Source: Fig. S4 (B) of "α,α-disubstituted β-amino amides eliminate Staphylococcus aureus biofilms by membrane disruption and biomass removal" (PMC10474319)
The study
The authors test small synthetic antimicrobial peptidomimetics (α,α-disubstituted β-amino amides A1, A2, A3) on Staphylococcus aureus biofilms, asking whether and how they act on the bacterial membranes and on the biofilm as a whole. Chlorhexidine and penicillin G are comparison treatments.

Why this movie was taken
It is the A3 treatment in a set of four flow-cell movies (the others: medium only, chlorhexidine, penicillin G). Biofilm of GFP-expressing S. aureus AH2547, grown on a glass coupon in a CDC biofilm reactor, is exposed in a treatment flow cell to full-strength TSB medium for 3 min, then 90 µM A3 for 3 h. Confocal microscope, z-step 10 µm. Green: GFP, a large protein made by the bacteria. Red (RFP channel): calcein red-orange, a much smaller dye. The two are used together as a membrane-integrity indicator. Bright field (Bf): biofilm is dark, biofilm-free areas are white, independent of fluorescence. The title card reads "A3 90 µM, 180 min, GFP-RFP-Bf channels"; panel layout, frame interval and scale are not known.

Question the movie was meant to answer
Do the green signal, the red signal and the bright-field biofilm change during exposure to A3, and if so when and where?

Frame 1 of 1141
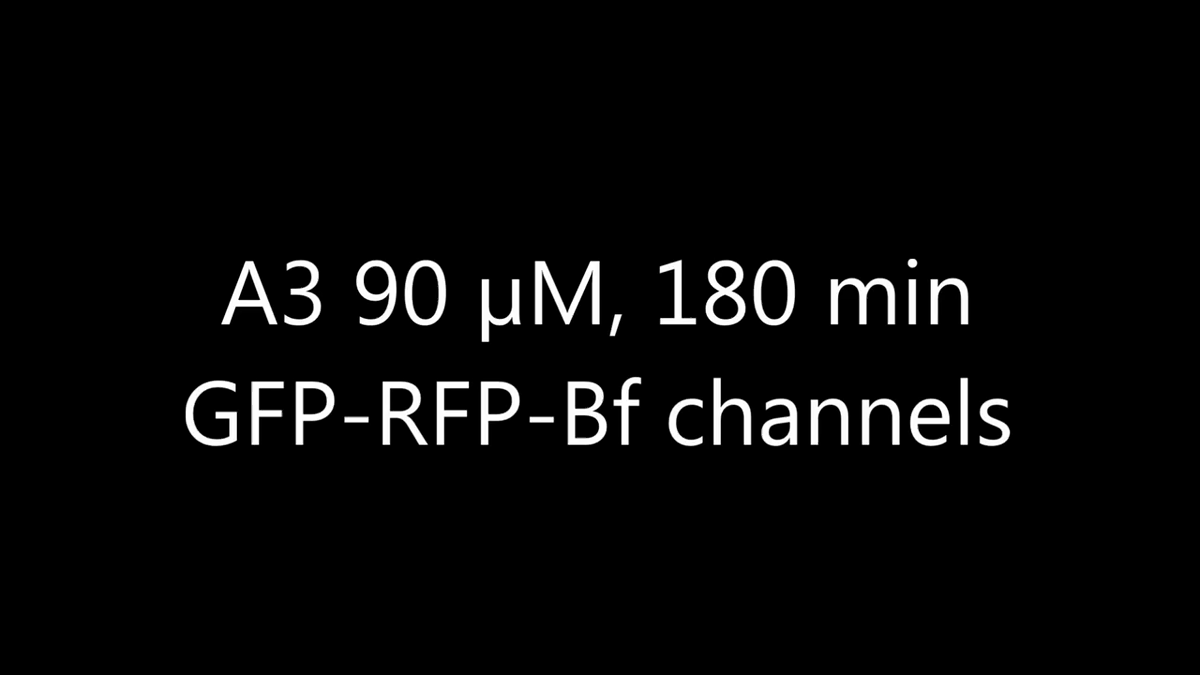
The system is a Staphylococcus aureus biofilm: cocci packed together on glass and held in a matrix they make themselves, in this species typically polysaccharide, protein and extracellular DNA. Each cell is bounded by a single lipid membrane, rich in anionic phospholipids, beneath a thick, porous peptidoglycan wall. That membrane holds the ion gradients that power the cell and keeps its contents in. The two markers test this barrier at different sizes. GFP, a protein of about 27 kDa made by the bacteria, should escape only through large breaches or lysis, while calcein red-orange, a far smaller dye that is usually trapped inside once cellular esterases have cleaved it, can leave through smaller lesions. Bright field reports separately whether the biomass stays attached.

A3 belongs to a class of small amphipathic mimics of antimicrobial peptides, which are generally thought to bind anionic membranes and disturb their packing. If it permeabilizes cells here, calcein might fall before GFP; if biofilm detaches, both should vanish along with the dark biomass. GFP can also dim without leaking, for instance if the cytoplasm acidifies.

This frame is only the title card, naming 90 µM A3 for 180 min, so the biofilm's starting state cannot yet be judged.

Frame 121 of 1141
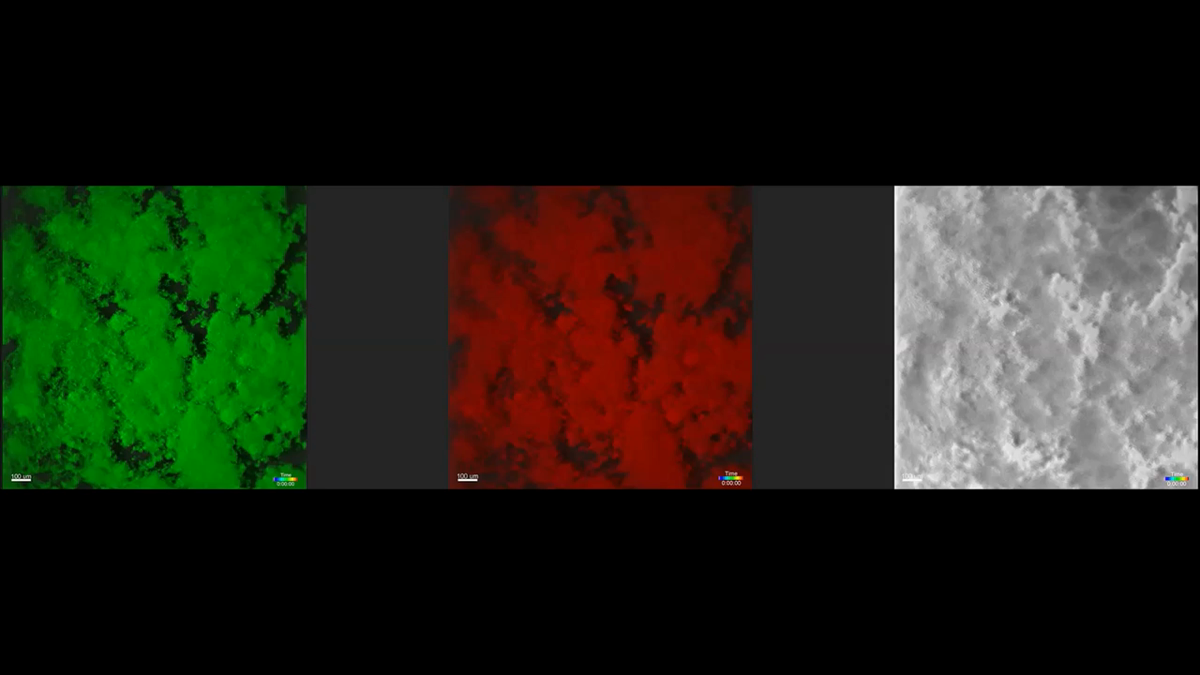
The biofilm enters the experiment as a nearly continuous sheet of bacterial clusters cut by irregular gaps, and its cells are holding both markers. GFP and calcein fill the same clusters and are missing from the same gaps, where bright field is also lighter, so these look like places with little biomass rather than cells that have already leaked. Such gaps can act as water channels in biofilms, and here they could let A3 reach cluster flanks as well as the top surface.

Bright field darkens unevenly, most in one upper patch, probably because the biofilm is thicker there; A3 might take longer to act through such depth. Calcein is weaker along the left margin, so later loss should be judged against each region's own start. By the 100 µm scale bar, these are communities of very many cocci, not single cells. The movie's clock reads zero, so this is the baseline, probably still in medium, and no response to A3 can be inferred yet.

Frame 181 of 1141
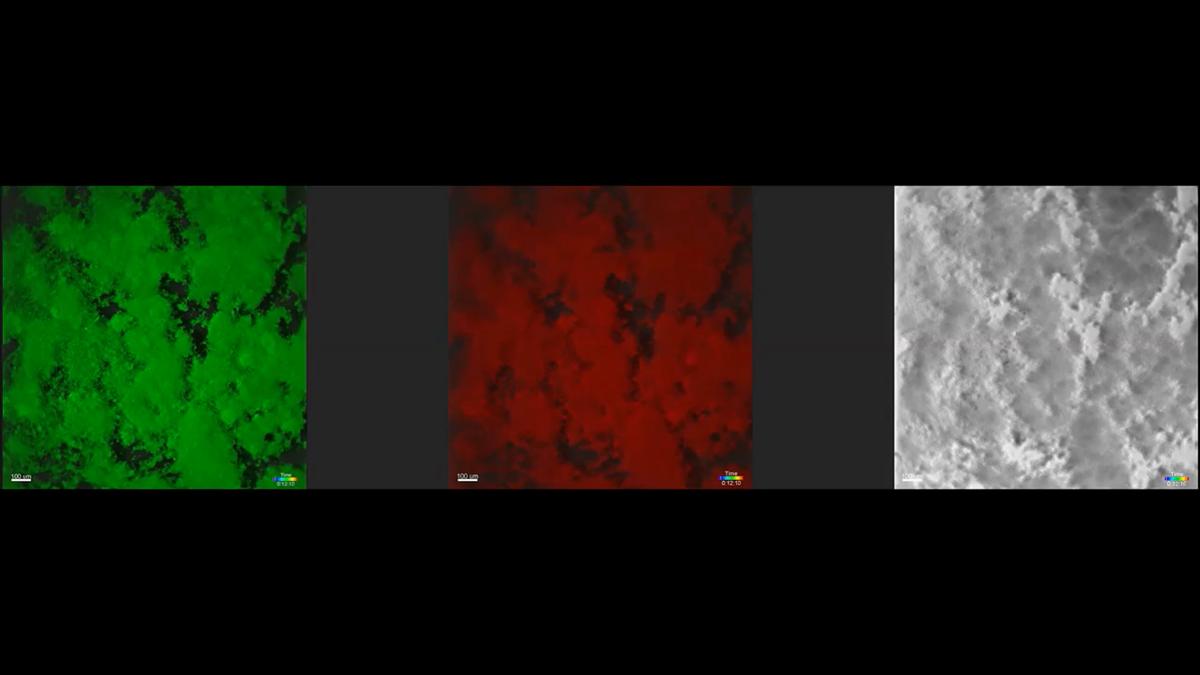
The bacteria begin to respond across the whole sheet at about 10 min on the movie's clock, roughly 7 min into A3 if the switch came at 3 min. Until then calcein only drifts down by about an eighth; then its loss steepens, and by 12 min nearly a quarter is gone. GFP dips in the same two minutes, but by only a few percent, and the biomass starts to darken in bright field while the gaps do not. Cluster outlines hold, so detachment cannot explain the dimming.

This fits A3 opening membrane lesions that pass the small dye but retain most GFP. Bleaching or ordinary efflux should not start abruptly, and in the medium-only movie calcein falls slowly without such a bend, losing about a tenth by this time; those processes probably explain the early drift only. No front spreads from the gaps, and the dense upper patch dims at least as much as its neighbours, so my suggestion that depth would delay A3 gains no support here. Darkening may mean that cells or matrix scatter more light, perhaps as they condense, though that is a guess.

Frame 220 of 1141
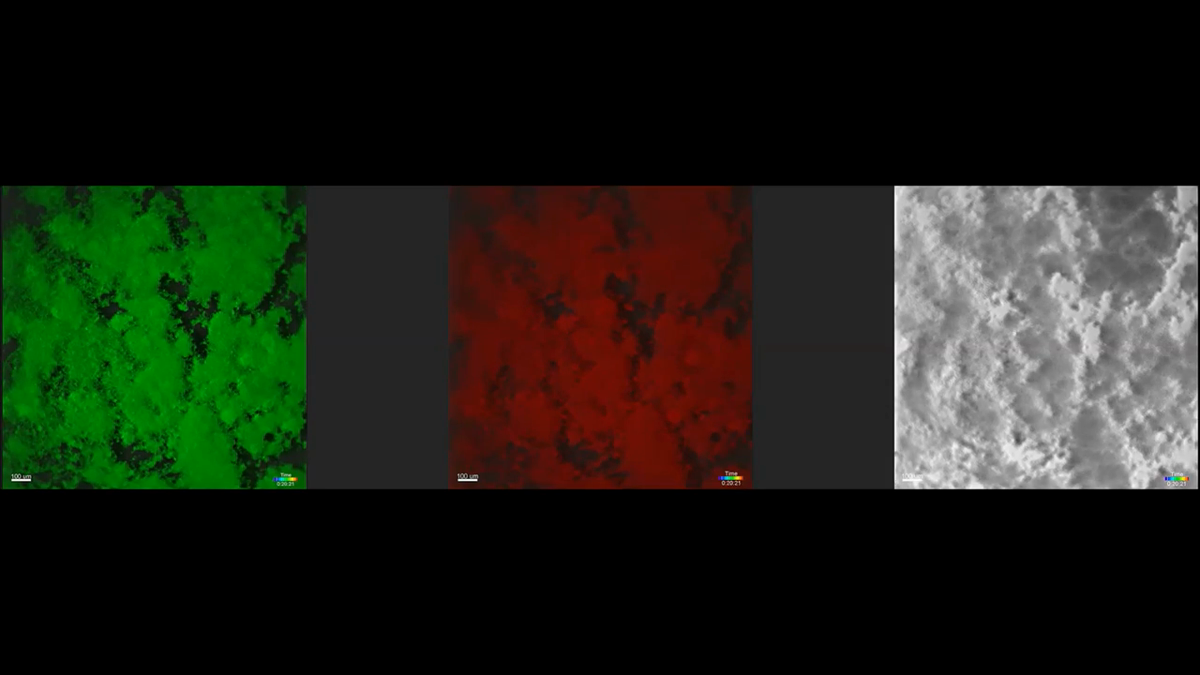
The bacteria complete their first, sheet-wide response and then level off, by about 18 min on the movie's clock. Calcein keeps falling fast until roughly 17 min, to about two thirds of its starting level, and then almost stops. GFP slips only slightly further, to about nine tenths. Half of the calcein drop is reached within about three minutes everywhere in the sheet, so A3 seems to act on these communities almost at once rather than creeping inward. The upper sheet loses somewhat more than the lower clusters.

Biomass darkens throughout the sheet over the same minutes, most visibly in the dense upper patch, while the gaps stay light; the cells are therefore scattering or absorbing more light without shedding. The timing ties this to the calcein loss, and growth is too slow to explain it. The chlorhexidine movie shows a smaller coupled calcein drop and darkening, whereas the medium-only and penicillin movies do not, so this probably marks membrane attack. Condensed cytoplasm or matrix could scatter more light, but the movie cannot say which. Shading alone is unlikely to explain the calcein loss, because GFP falls much less.

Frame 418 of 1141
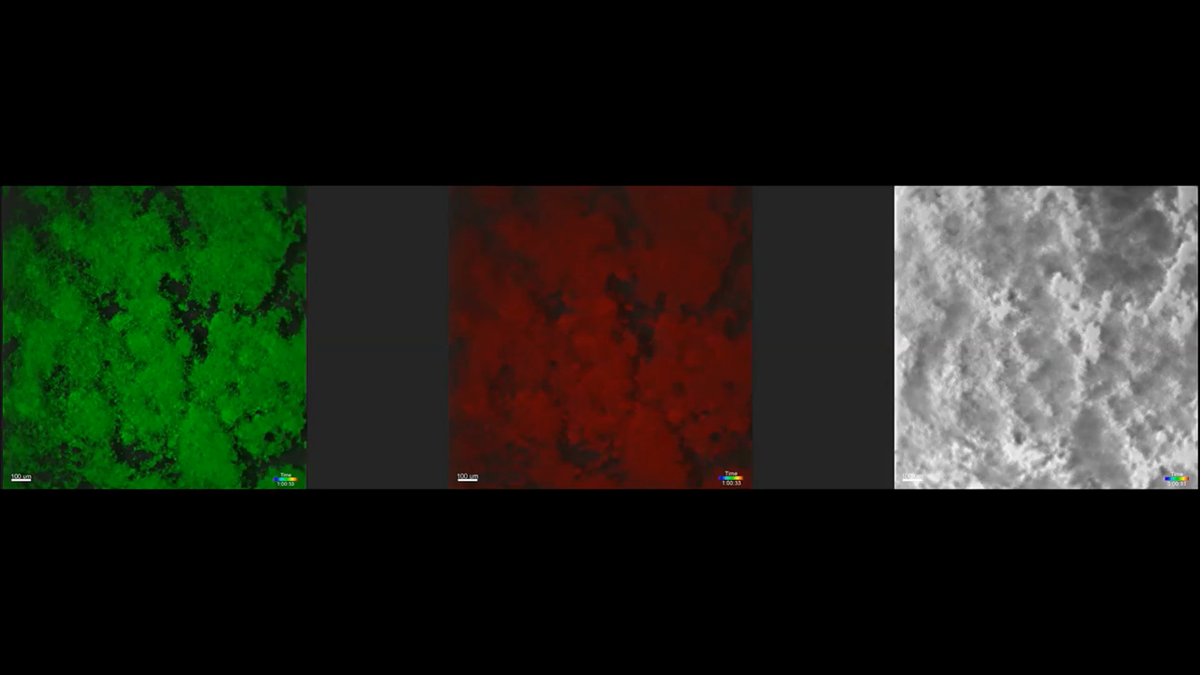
The bacteria pass through a lull and then begin a second, slower phase of loss, about an hour in by the movie's clock. Between about 20 and 35 min calcein and GFP hardly change. Both then start to fall a little faster with time, so that by an hour calcein is near half of its starting level and GFP near three quarters. In the medium-only movie calcein falls by a similar amount over these minutes, so bleaching or dye efflux could supply much of the calcein loss here; GFP there barely moves, so its decline in A3 needs another cause. A rate that slows and then rises again fits neither bleaching nor a simply emptying dye pool.

GFP also looks more granular within the clusters. Some cells may be starting to lose or quench the protein, as acidification would do, though a small focus change could alter the texture too. The biomass, darkest at about 25 min, begins to pale very slightly, but gaps and dense upper patch keep their outlines in bright field. If A3 has damaged membranes, it has not yet dispersed the biofilm.

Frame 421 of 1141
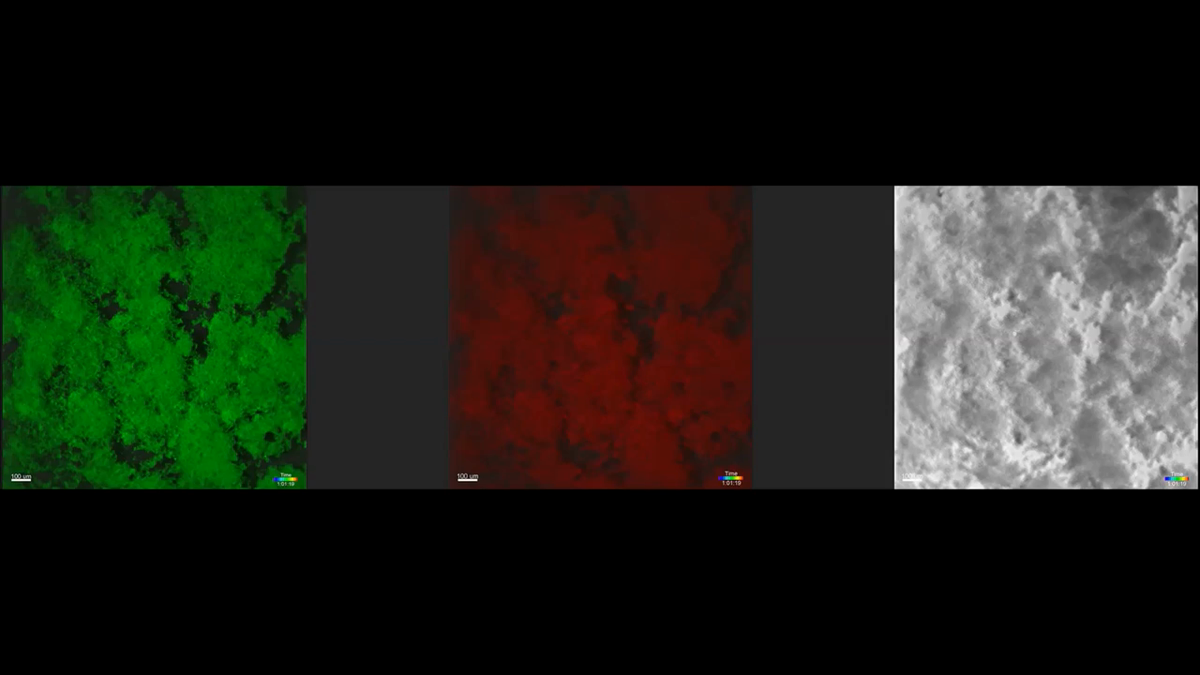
The biofilm did not visibly change over this interval, which covers only about 45 seconds on the movie's clock, just past one hour. Differences in GFP and calcein brightness are no larger than the flicker between neighbouring time points, and the clusters, gaps and dense upper patch keep their outlines in bright field.

No cluster suddenly loses its GFP or breaks away from the glass, so whatever A3 is doing at this stage is slow at the scale of whole communities. That does not rule out abrupt failure of individual cocci, because many cells failing at different times would average into a smooth decline. The grainy GFP texture noted earlier persists, which makes a momentary focus jump less likely as its cause, though slow focus drift remains possible.

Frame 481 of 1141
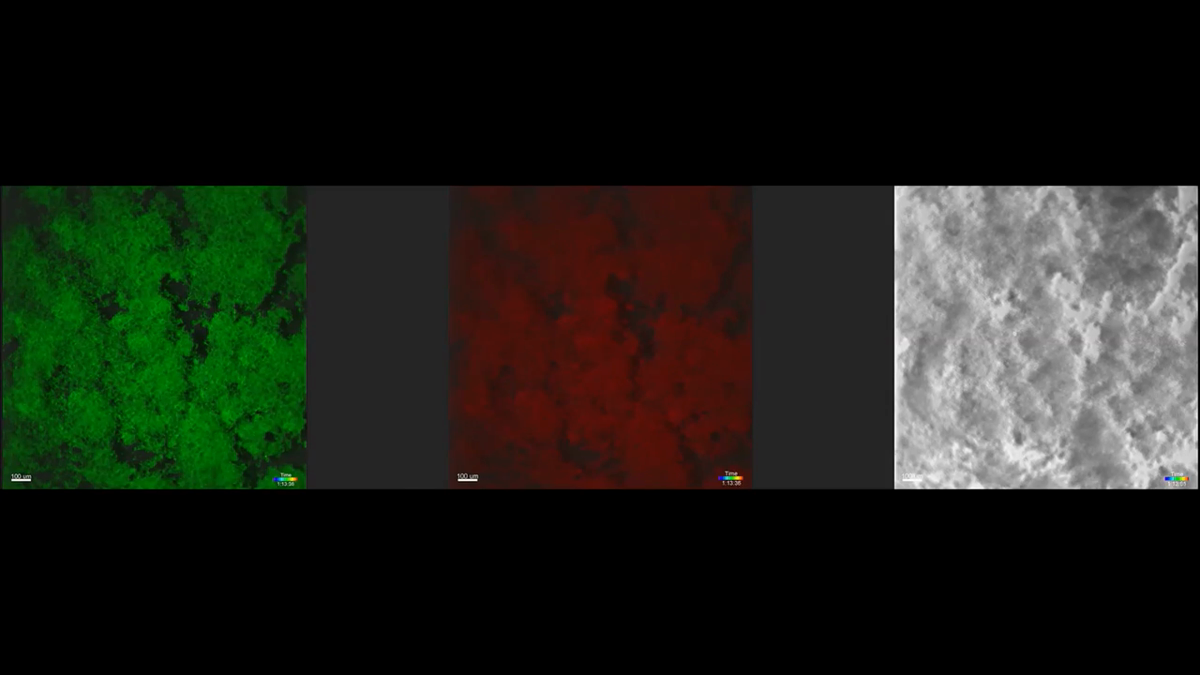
The bacteria are now losing both markers faster and in step. Over about 12 minutes on the movie's clock, to roughly 1 h 14 min, GFP and calcein each shed nearly a fifth of what remained. The upper sheet and left margin are dimmer than the compact central and lower clusters, but much of that difference was there already: relative to its own start each region fades almost equally, with the upper sheet only a few minutes ahead. The biomass also pales slightly throughout the sheet, while gap edges and the dark upper patch stay in place in bright field, so signal is dropping within attached biomass rather than leaving with detached pieces.

GFP also breaks up further into bright specks on a dimmer background, as if small groups of cocci keep the protein while neighbours lose it. Bleaching alone should slow with time, so a quickening loss fits it poorly. Membrane lesions widening enough to pass GFP, or lysis of some cells, would explain a loss that no longer depends on molecule size; acidification could quench GFP still inside, but does not by itself explain the matching calcein fall. A slow focus drift could add to the graininess.

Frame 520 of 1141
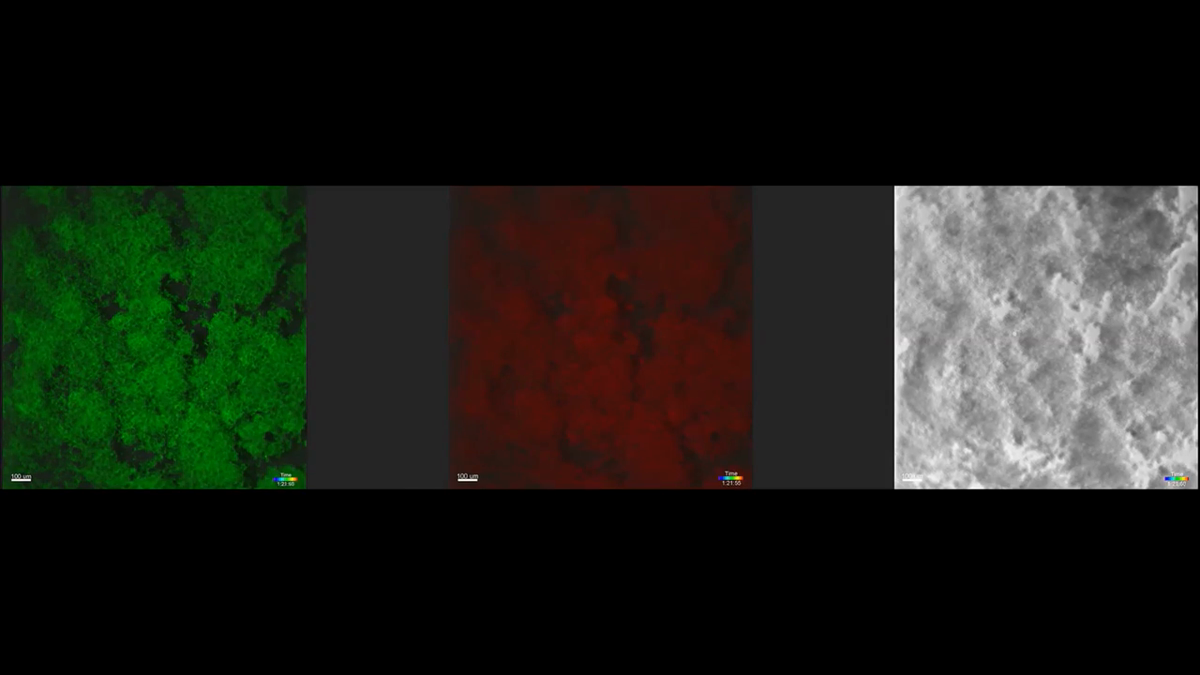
The bacteria keep losing both markers at a steady pace over these eight or so minutes, to about 1 h 22 min, with no sudden step; about half of the starting GFP and a third of the calcein remain. Compact central clusters still look brightest, but they lag the upper sheet and left side by only about seven minutes when each is judged against its own start. Cocci more than about 40 µm from a gap lose GFP at the same pace however deep in the cluster they lie, and those nearer a gap run slightly ahead. Slow penetration of A3 inward from the gaps is therefore unlikely to set the timing; a narrow edge effect, from flow or merely from sharper gap edges, is possible.

The gaps show no rise in GFP, but flow would carry away released protein, so this does not distinguish leakage from quenching inside cells. Calcein falls in proportion to GFP, which favours leakage or lysis, as pH quenching of GFP need not affect the dye. The biomass continues to pale and its contrast with the gaps softens, but the main outlines persist, so there is still no clear detachment.

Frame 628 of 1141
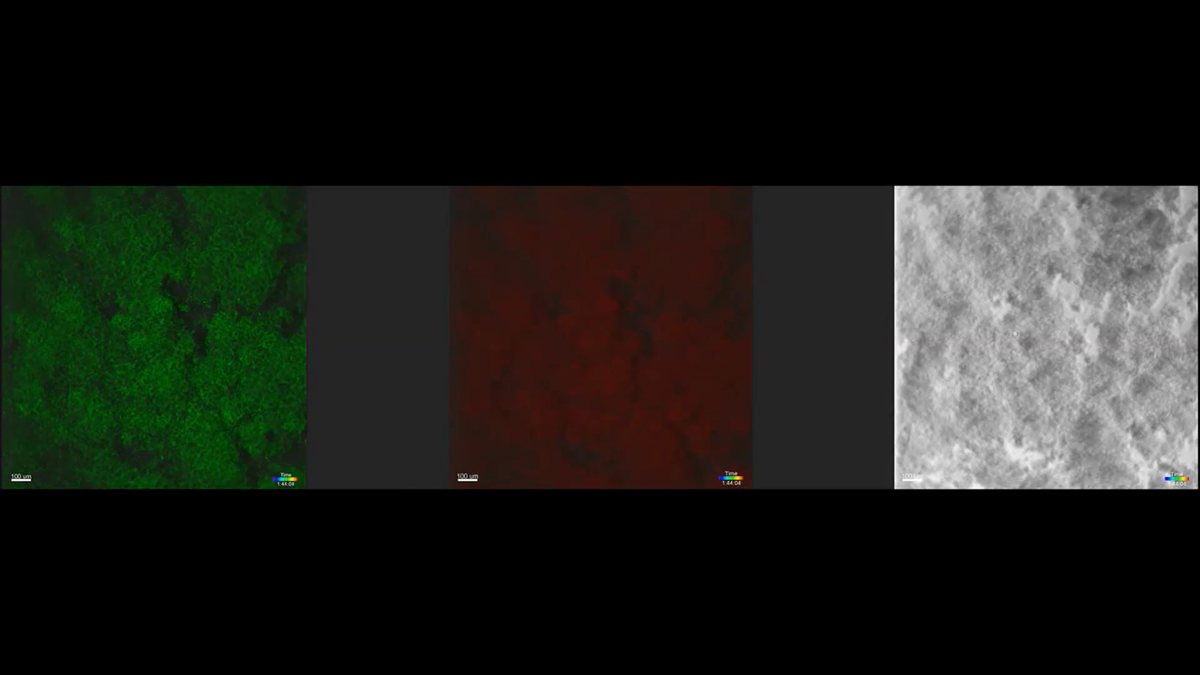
The bacteria lose much more of both markers over these 22 minutes, to about 1 h 44 min, at an almost constant rate. GFP drops from about half to a third of its starting level and calcein from a third to a fifth, so the two are leaving together. The upper sheet and left side are dimmest, while compact central clusters and scattered specks still hold signal; relative to their own starts these regions differ by only a few minutes, so most communities are failing on nearly the same schedule, with scattered cocci lasting longer.

The biomass meanwhile becomes lighter and more evenly grainy in bright field, and by now is slightly paler than before A3. Even the dense upper patch pales, reversing its earlier darkening, so any condensation there was not lasting. Cells that leak cytoplasm scatter less light, so paling together with loss of both markers favours leakage or lysis over acid quenching alone. Thinning of the biofilm or focus drift could contribute. The main gaps keep their positions and do not widen clearly, so large-scale detachment is still not evident: the matrix and emptied walls are probably staying attached.

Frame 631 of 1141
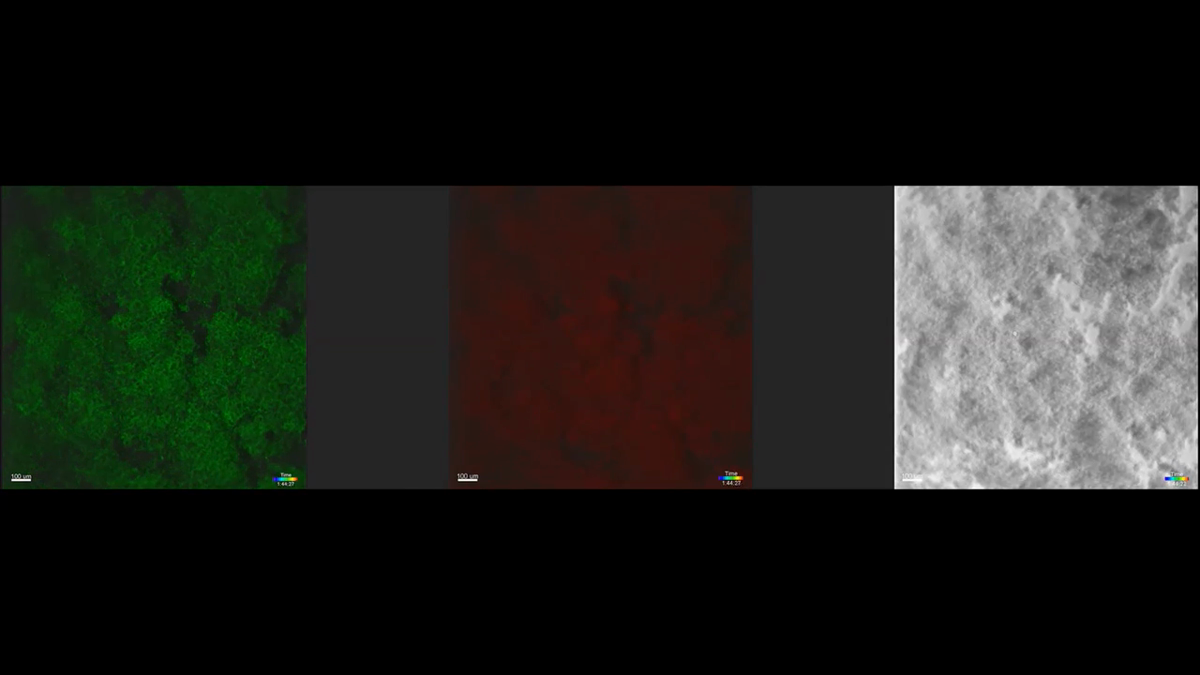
The biofilm did not visibly change over this interval, which spans less than half a minute on the movie's clock, at about 1 h 44 min. GFP shifts slightly from speck to speck, but no more than neighbouring time points flicker. Calcein stays barely above the gaps, and the biomass keeps its outlines in bright field.

The compact clusters beside the central gap still hold GFP, and so does a small islet of cocci within the gap, which stays attached even though medium should reach it from several sides. This again suggests that how easily A3 reaches the cells does not by itself decide which ones keep their GFP. Some cocci may have membranes that resist damage longer, or GFP may be held by the wall and matrix after the membrane fails; this interval cannot separate the two. No cluster empties or breaks away abruptly, so the decline remains slow at community scale.

